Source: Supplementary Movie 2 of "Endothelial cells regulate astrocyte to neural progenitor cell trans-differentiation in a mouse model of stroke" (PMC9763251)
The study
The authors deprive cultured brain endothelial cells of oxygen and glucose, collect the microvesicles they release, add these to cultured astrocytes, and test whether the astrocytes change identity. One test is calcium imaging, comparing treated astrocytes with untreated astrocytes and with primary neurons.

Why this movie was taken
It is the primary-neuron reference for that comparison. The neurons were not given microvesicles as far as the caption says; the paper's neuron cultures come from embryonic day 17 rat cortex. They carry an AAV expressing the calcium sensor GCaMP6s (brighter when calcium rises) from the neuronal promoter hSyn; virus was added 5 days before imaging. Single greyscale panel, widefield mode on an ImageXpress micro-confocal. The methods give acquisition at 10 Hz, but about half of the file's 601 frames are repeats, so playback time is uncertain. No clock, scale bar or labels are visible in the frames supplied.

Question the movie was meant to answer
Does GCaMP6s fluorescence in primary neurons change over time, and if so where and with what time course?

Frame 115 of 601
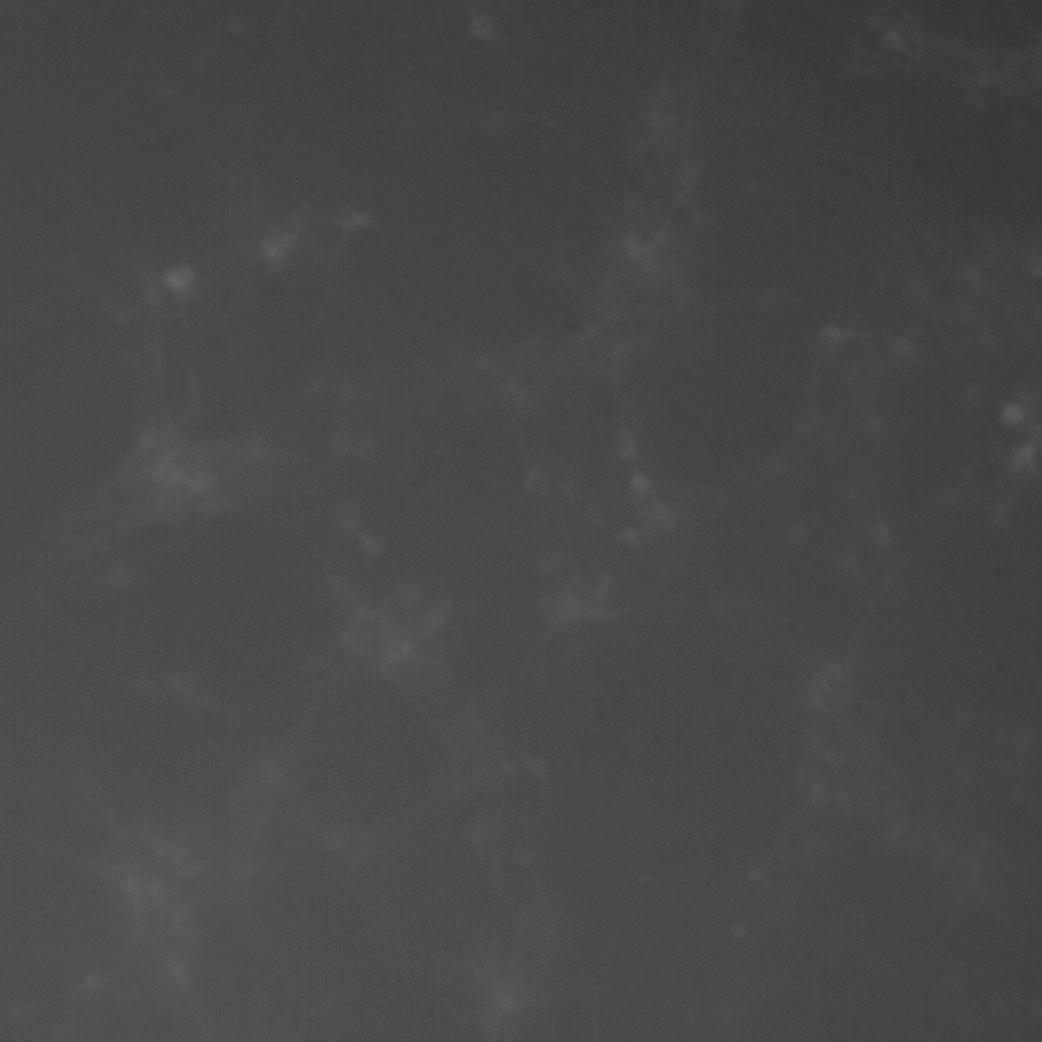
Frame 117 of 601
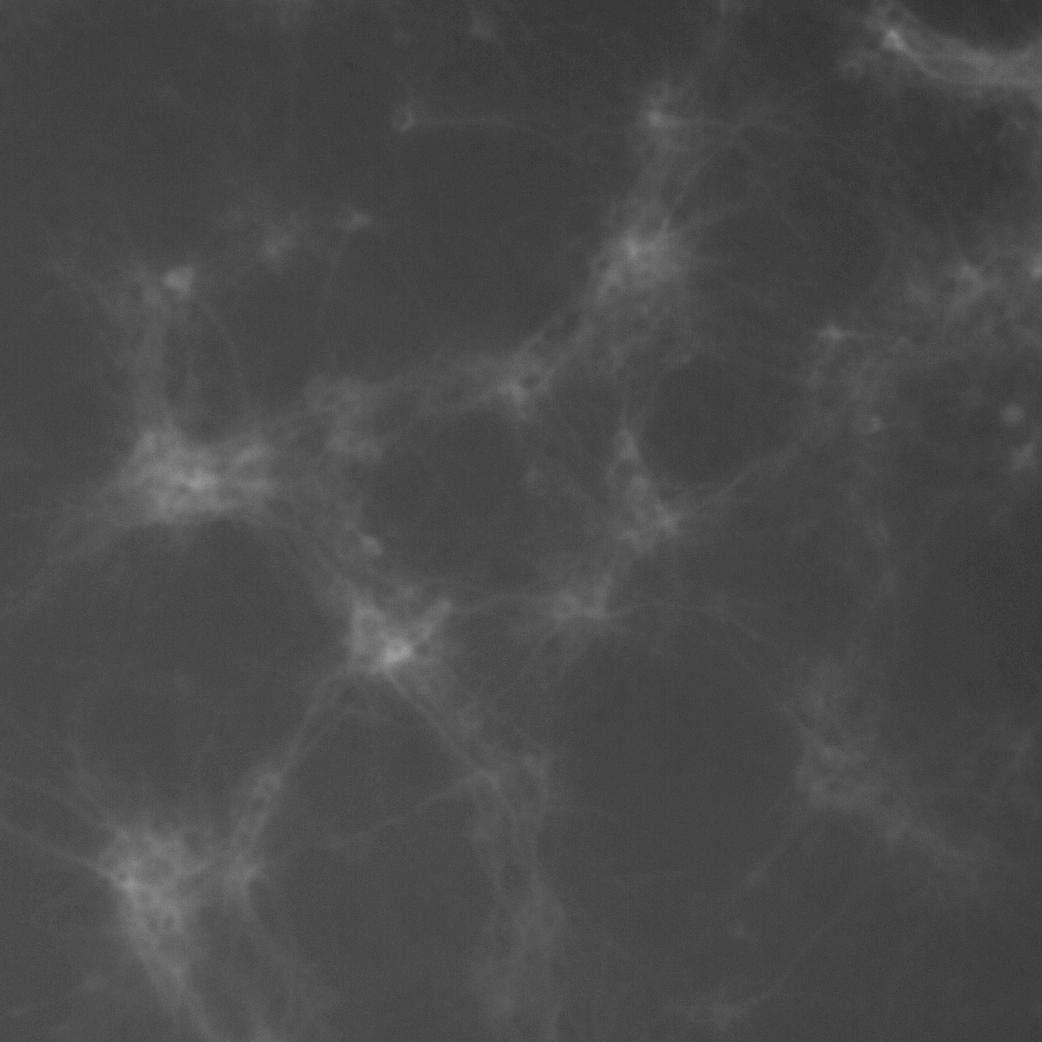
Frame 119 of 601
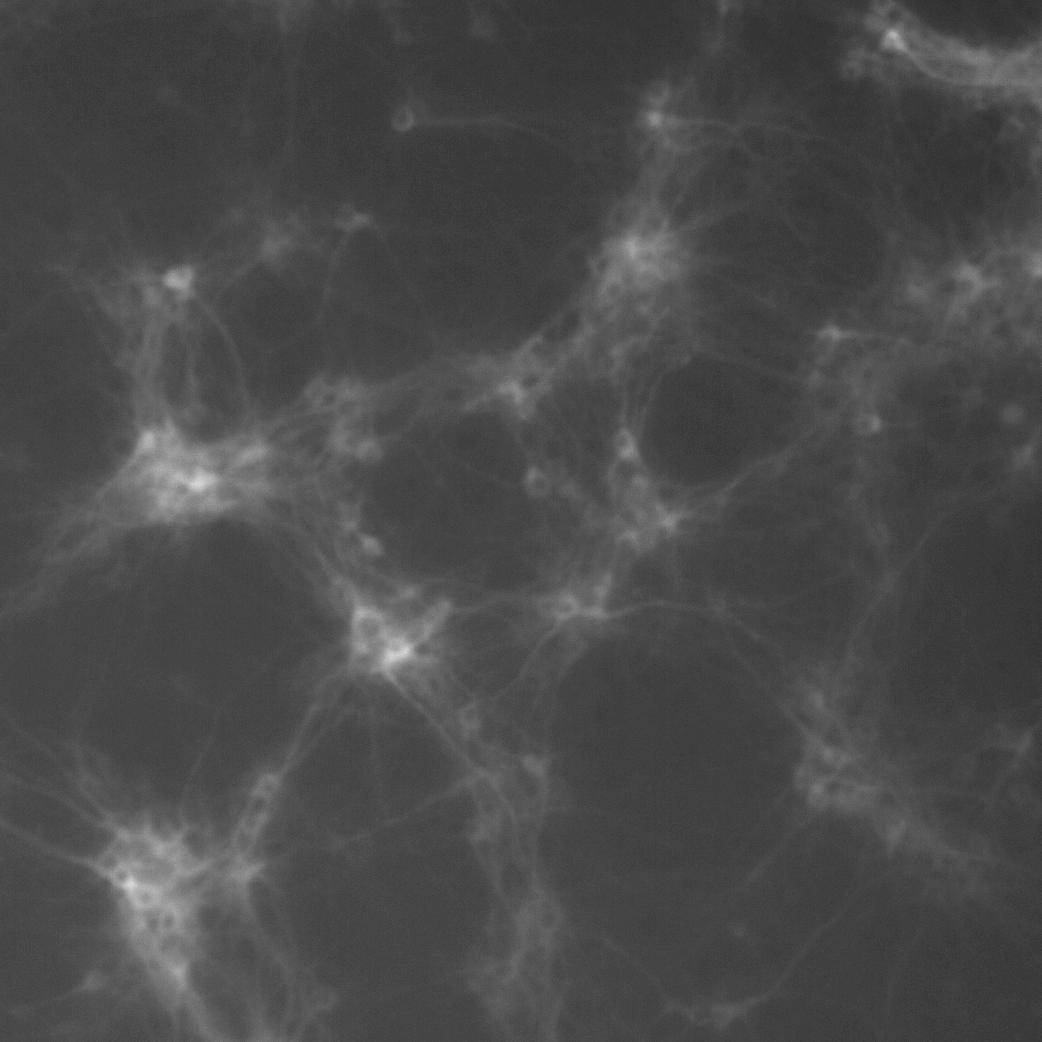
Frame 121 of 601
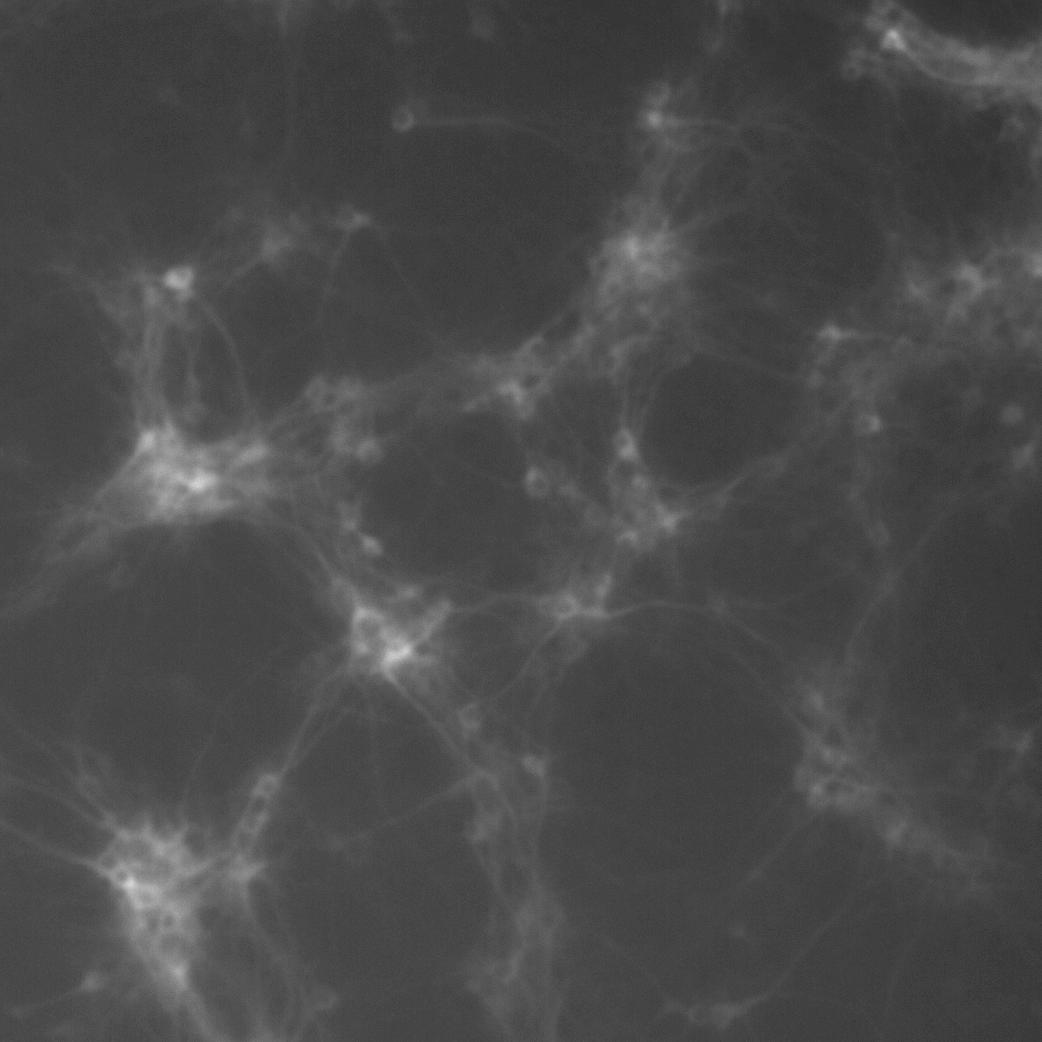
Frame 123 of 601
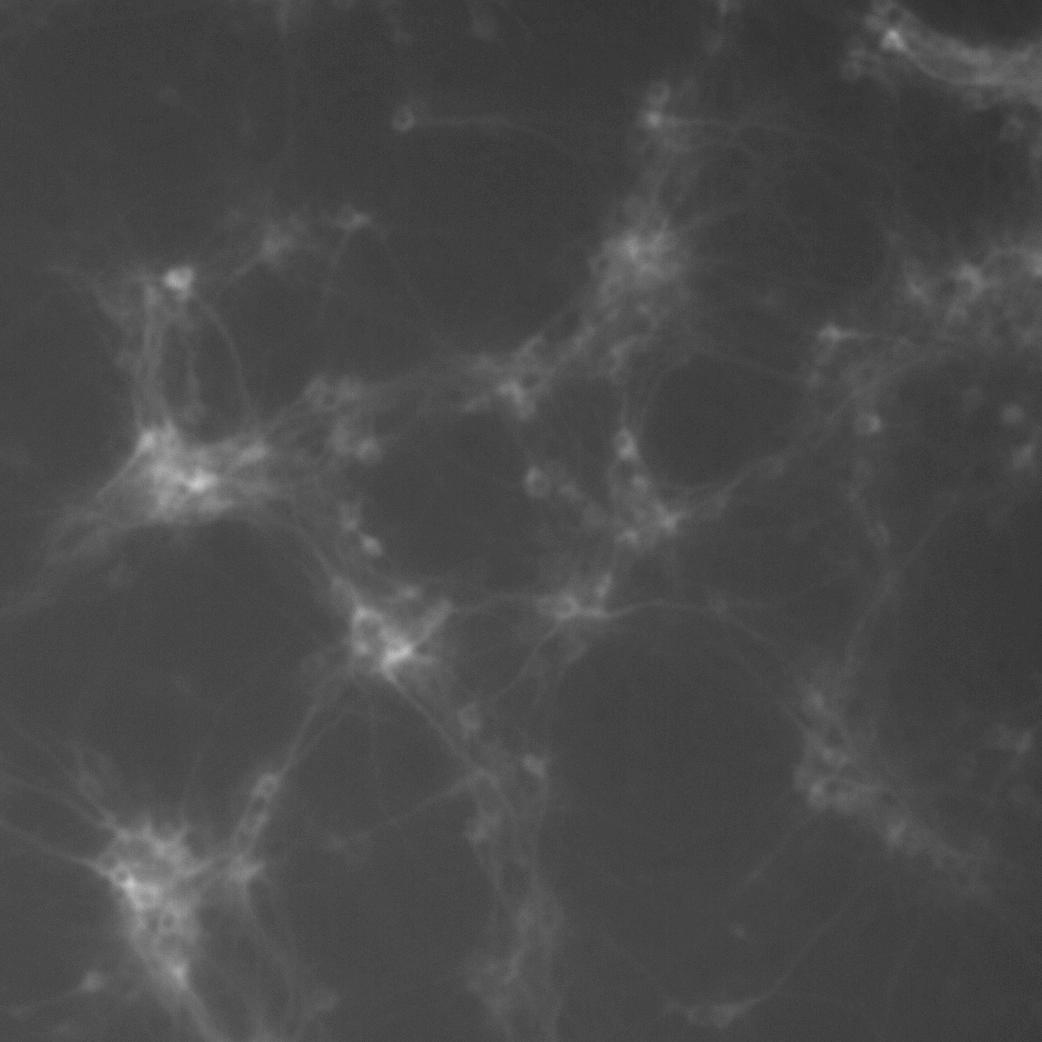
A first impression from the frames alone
Two sites that stir one frame before the network burst seem to light again in the later sparse events, so they may be leader neurons. Seen: in frame 115 a small upper-edge body and a lower-edge patch rise before the clusters. At frame 473 signal appears at what look like the same two places, and the notes also list an upper-edge body in the small event near frame 389, while dense clusters stay flat. Established knowledge: cultured cortical networks often contain early-firing cells that precede population bursts. Inference: one sparse set may start all three events, with only the first spreading to the clusters. The notes describe these sites separately and never link them. Identity across events was judged by position only.

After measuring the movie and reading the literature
Burst starters mostly not the later leaders
About fifteen small spots light just before one culture-wide calcium burst, but of the two proposed leader sites one is really two different cells and the other lights again only late, so neither leads all three events.

Leadership cannot be established from three events, causation not at all from a passive recording, and the one timing test possible here came out against it. With that said first: of the two sites proposed as leaders, 0 of 2 lead in all 3 events.

The first reader saw two spots light one frame before the burst and thought they lit again in later small events. The early lighting is real. From frame 95 to 113 there are 0-1 onset sites per frame; at 115 there are 15, while dense clusters are still flat. Camera readout and blending do not explain it: in the same rows the upper body is at full height while a cluster has under one percent of its later rise. The early set is also larger than two.

At the upper edge, frame 115 shows a round body; frames 387 and 473 show a neighbour cut by the frame edge, with forked processes. The image does not shift, and the round body is still visible at rest before each event, yet it stays silent in the later two. At the lower edge the same place recurs but late: rank 28 of 37 sites in event 3 and first-frame share 0.28 against a median of 0.70 in event 2. In event 3 its share, 0.15, is within the range of other sites.

A weaker idea partly survives. Early sites are active later more often than control positions: 4/15 and 6/15, p 0.003-0.006. Without the frame rim this is 3/10 (p 0.01) and 3/10 (p 0.08-0.11), and 1/10 in event 3's first frame, so recurrence in event 3 leans on edge cells. Sites early at 115 are not earlier than others in event 3 (4 sites, p 0.27) or event 2 (2 sites, p 0.89). One other soma, near (734,928), rises at 115 and first of 37 sites at 467, but is silent in event 2 and was found by screening; its chance level is p 0.06-0.07 by the stricter controls.

Seen: two cells at one edge, late recurrence at the other, partial re-use. Untested: why cells start first and whether they matter.

The paper uses this movie as a positive control. Supplementary Fig. 3k,l plots one cell in a crop without either edge site; the text gives no firing order. The nearest known work, PMC6554329, describes alternating initiation zones outside the most active areas; PMC5567348, PMC3704672 and PMC3704913 describe leaders and nucleation sites. What is left as new is one small example. No other movie shows primary neurons.

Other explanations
1. One fixed leader set starts all three events (about 5%). For: some sites recur above chance. Against: upper-edge body silent later, lower patch late, and the curved soma and (1004,510), among the strongest at 387, show no shape-matched rise at 115.
2. Other leaders, chiefly (734,928) with right-edge sites (about 15%, compatible with the best explanation). For: early at 115, first of 37 sites at 467. Against: 2 of 3 events, silent in event 2; found by screening about 15 sites; chance that a 115 site matches a 467 onset is p 0.06-0.07 against bodies or burst maxima (0.01 by random shift).
3. Drift or focus change makes one cell look like two (under 3%): zero shift, body still visible at rest.
4. Camera readout or frame blending makes the 115 pattern (about 5%). For: sites lie in the top and bottom rows, and faint haze is also highest in the top rows. Against: in the same rows the upper body is at full height while cluster (898,44) has 0.4 of its later 58 grey levels; row slopes of 115 on 117 are 0-3%.
5. Noise (under 2%): excluded by checks.
6. Out-of-focus or hidden early cluster cells (possible, about 15%): cannot be excluded.

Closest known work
Nearest: PMC6554329 (opened, passages): alternating burst initiation zones in cortical cultures, in areas of intermediate rather than highest activity. Same: early cells outside the bright clusters, start sets that change. Differs: 1024 electrodes at 0.3 mm pitch, hundreds of bursts; here cells are seen but only 1 burst and 2 sparse events.
PMC5567348 (opened, passages): 76 of 653 active channels (11.6%) are major leaders, usually stable over 15 h. Here stability is not shown.
PMC3704672 (opened): leader neurons; different leaders give different propagation patterns.
PMC3704913 (opened): calcium imaging of rat cortical cultures; bursts nucleate at specific independent sites.
PMC4673430 (opened, passages): burst-predicting electrodes.
PMC10534818 (opened, passages): subnetwork bursts in clustered cultures.
PMC13433133 (search opening only): initiation zones change with stimulation.
Left as new: only this one cell-level example of partial re-use between a full burst and two sparse events; no new principle.

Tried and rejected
A check gave no output and was redone on 2x2-binned frames; a check was cut off and redone as; a check failed on a function argument and was redone as a check. A first overlap test gave 8 of 14 in event 3, with looser matching and split right-edge peaks; merged it is 6/15, and 3/10 inside the rim. A check counted the later upper-edge cell as early at 115 through spill from its neighbour; without it 4 sites remain and the result is unchanged. Local background subtraction turns regions near bright clusters negative in the burst, so burst participation was judged by shape and absence is not claimed firmly. Drift, rolling shutter, blending and noise were tested as main causes and rejected. Even-numbered frames were not supplied; kept frames contain no successive duplicates.

